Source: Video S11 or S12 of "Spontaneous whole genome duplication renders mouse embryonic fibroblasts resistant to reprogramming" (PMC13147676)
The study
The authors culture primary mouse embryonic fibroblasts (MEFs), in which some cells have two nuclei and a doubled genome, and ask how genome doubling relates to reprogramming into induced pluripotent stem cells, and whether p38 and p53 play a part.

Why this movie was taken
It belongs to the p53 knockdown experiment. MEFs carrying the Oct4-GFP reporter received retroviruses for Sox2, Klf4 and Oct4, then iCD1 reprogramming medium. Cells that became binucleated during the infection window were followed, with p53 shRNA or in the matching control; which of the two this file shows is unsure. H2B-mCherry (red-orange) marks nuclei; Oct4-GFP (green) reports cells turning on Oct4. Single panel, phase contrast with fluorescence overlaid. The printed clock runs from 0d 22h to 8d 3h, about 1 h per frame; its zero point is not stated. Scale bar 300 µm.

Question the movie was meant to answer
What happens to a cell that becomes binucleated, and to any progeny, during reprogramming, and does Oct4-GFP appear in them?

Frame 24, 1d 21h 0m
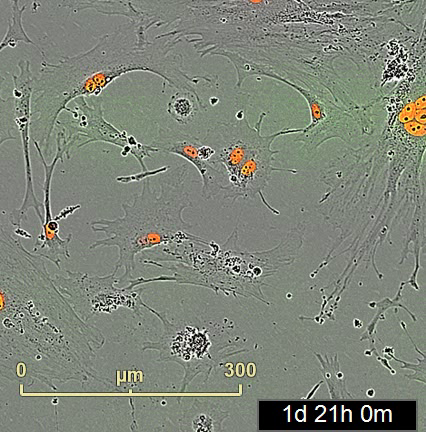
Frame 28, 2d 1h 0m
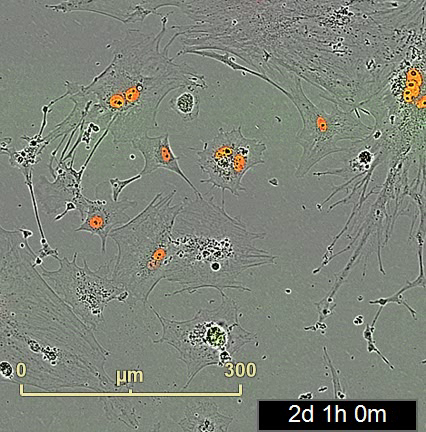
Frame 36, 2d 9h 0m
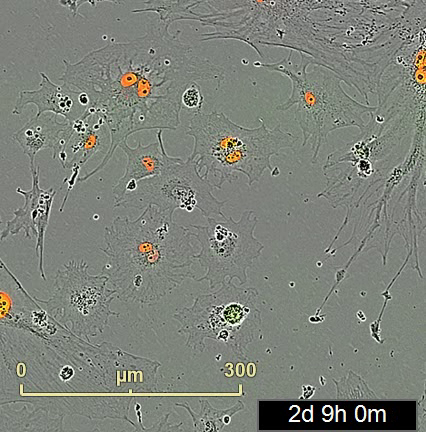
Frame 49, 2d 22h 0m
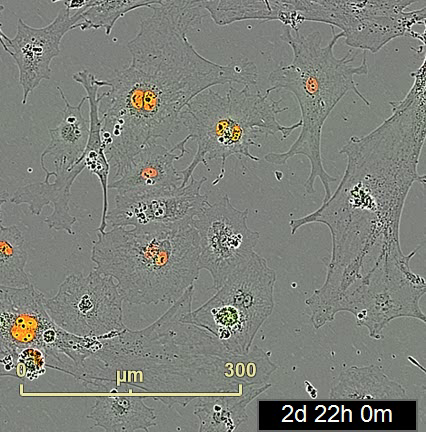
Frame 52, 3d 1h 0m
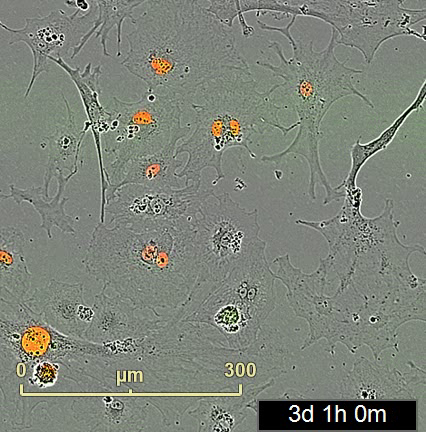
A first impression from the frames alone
A dim second nucleus gradually gains H2B-mCherry, pointing to cell fusion rather than failed cytokinesis. Seen: a small labelled cell meets a thin unlabelled cell around 1d 15h. By 1d 21h one cell holds a bright and a very dim nucleus, and the two look alike by about 3d 5h. Established: sister nuclei from one mitosis should begin with similar histone label, while nuclei in a heterokaryon share newly made proteins. Inference: spontaneous fusion of two MEFs made this binucleated cell, and the fill-in reports histone supply without an intervening mitosis. A binucleation count that assumes cytokinesis failure would misclassify it.

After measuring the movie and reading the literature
A two-nucleus fibroblast probably made by cell fusion
In a study that blames two-nucleus mouse fibroblasts mostly on failed cell division, one cell in the control movie probably gained its second nucleus by merging with an unlabelled neighbour, because that nucleus starts almost free of the red histone label and fills over about a day and a half until it matches the first.

Proof of fusion would need a membrane marker, raw channels, faster imaging or a two-colour co-culture. None is available, so what follows is the best reading of one cell.

Up to frame 17 a small fibroblast carries one red nucleus. By frame 18 it has moved about 64 µm into the granular middle of an unlabelled flat region, still with one red nucleus. From frames 20-22 a faint second nucleus appears beside it. Its integrated red is 0.15-0.19 of the bright one, then 0.33, 0.50 and finally equal by frames 55-60. The end values lie well below the brightest nuclei, so clipping does not explain the match. Granules make the last step uncertain.

Of three binucleated cells traced from origin, this is the only one that behaves so. The other two round up and return with two nuclei whose brightness ratios one frame later are 0.97 and 0.98. In the case in question, Oct4-GFP later rises on both sides of the nuclear pair together and one outline surrounds both nuclei. Fusion with an unlabelled neighbour fits best, at 75-80%. Unlabelled neighbours are expected because the label is retroviral. Two rivals remain: an overlapping cell that began making label, and a quick mitosis missed between hourly frames. At frame 18 the parent nucleus is dark and contracted, which keeps the second alive.

Why the second nucleus fills is untested. The bright nucleus dims meanwhile, but one of two control pairs dims as well, so transfer from one nucleus to the other is not shown. Total red rises later, which suggests new label.

No further case was found in four other H2B movies, but the scan is insensitive: it flagged artificially dimmed pairs in only 6 of 24 frames. It gives no rate.

The paper lists cytokinesis failure, slippage and endoreplication and has no fusion class. Fig 4F shows that this file is the control movie and follows another cell. Whether this cell was counted is unknown, so the warning concerns still-image counts more than the authors' tracked divisions.

Spontaneous fusion of fibroblasts is known, as is spontaneous fusion of H2B-labelled epithelial cells. What is left is one apparent example in primary MEFs during retroviral reprogramming. Ecotropic virus particles can fuse mouse cells and this event falls in the infection window, but that link rests on timing alone.

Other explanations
1. A separate overlapping cell that began to express its own retroviral label (about 10-12%). For: no membrane marker. Against: GFP rises on both sides together, one outline, nuclei in contact for over 150 h.
2. Fusion in which the partner was itself starting to express the label. Not separable from sharing; included in the favoured reading.
3. Failed cytokinesis with unequal label (about 5-8%). For: hourly sampling could miss a quick mitosis, and at frame 18 the nucleus is dark, contracted and at half its red signal. Against: one labelled nucleus in frames 18-20, and 2 of 2 mitotic pairs equal one frame after rounding. Total red does not settle it, because the overlay clips.
4. Display or focus artefact (about 3%). Against: gradual change over tens of frames; control pairs stay near equal.
5. Engulfed cell or debris (about 1%). Against: nucleoli and survival for 6 days.

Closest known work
Nearest opened: PMC7281535, which cites spontaneous fusion between incompletely transformed fibroblasts (its ref 25) and selects spontaneous myoblast hybrids. Same kind of event; differs in immortalised human cells, drug selection and no label filling.
PMC13663049 (opened): spontaneous fusion of H2B-GFP and H2B-mCherry breast epithelial cells, imaged on an Incucyte. Same label logic; other cell type, hybrids studied after selection.
PMC3248137 (opened): PEG-forced 3T3 fusion and p53; induced.
PMC6095493 (opened): histone H1 exchange between fungal heterokaryon nuclei, and cites classic linker-histone transfer into avian nuclei.
PMC4717186 (opened): assay of ecotropic MLV fusion-from-without in mouse SC-1 cells, syncytia measured at 24 h.
PMC13147676 (opened): source; no fusion.
PMC4926360, PMC5814202 (search abstracts only): cancer cells fusing with fibroblasts or other cells.
Left as new: one apparent spontaneous fusion between primary MEFs during retroviral reprogramming, with label filling over about 35 h.

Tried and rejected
- Bright-nucleus dimming as proof of redistribution: rejected; one of two control pairs dims too.
- Halving of total red as a mitosis test: rejected; overlay clips and control daughters did not halve.
- Absence in other movies as evidence of rarity: rejected; scan sensitivity only 6 of 24 frames. Raw unlinked hits were 31, 20, 1 and 8 in files 14, 7, 8 and 9 and were not inspected one by one.
- Earlier statement that the left control was equal "from the start" rested on frame 30; now measured at frame 21.
- Red in the partner before contact: none above threshold.
- Partner nucleus in phase before contact: not resolved.
- Identity swap at frames 54-57: none seen by eye.
- Red-fit values after about frame 131 not used: GFP and overlap inflate areas.

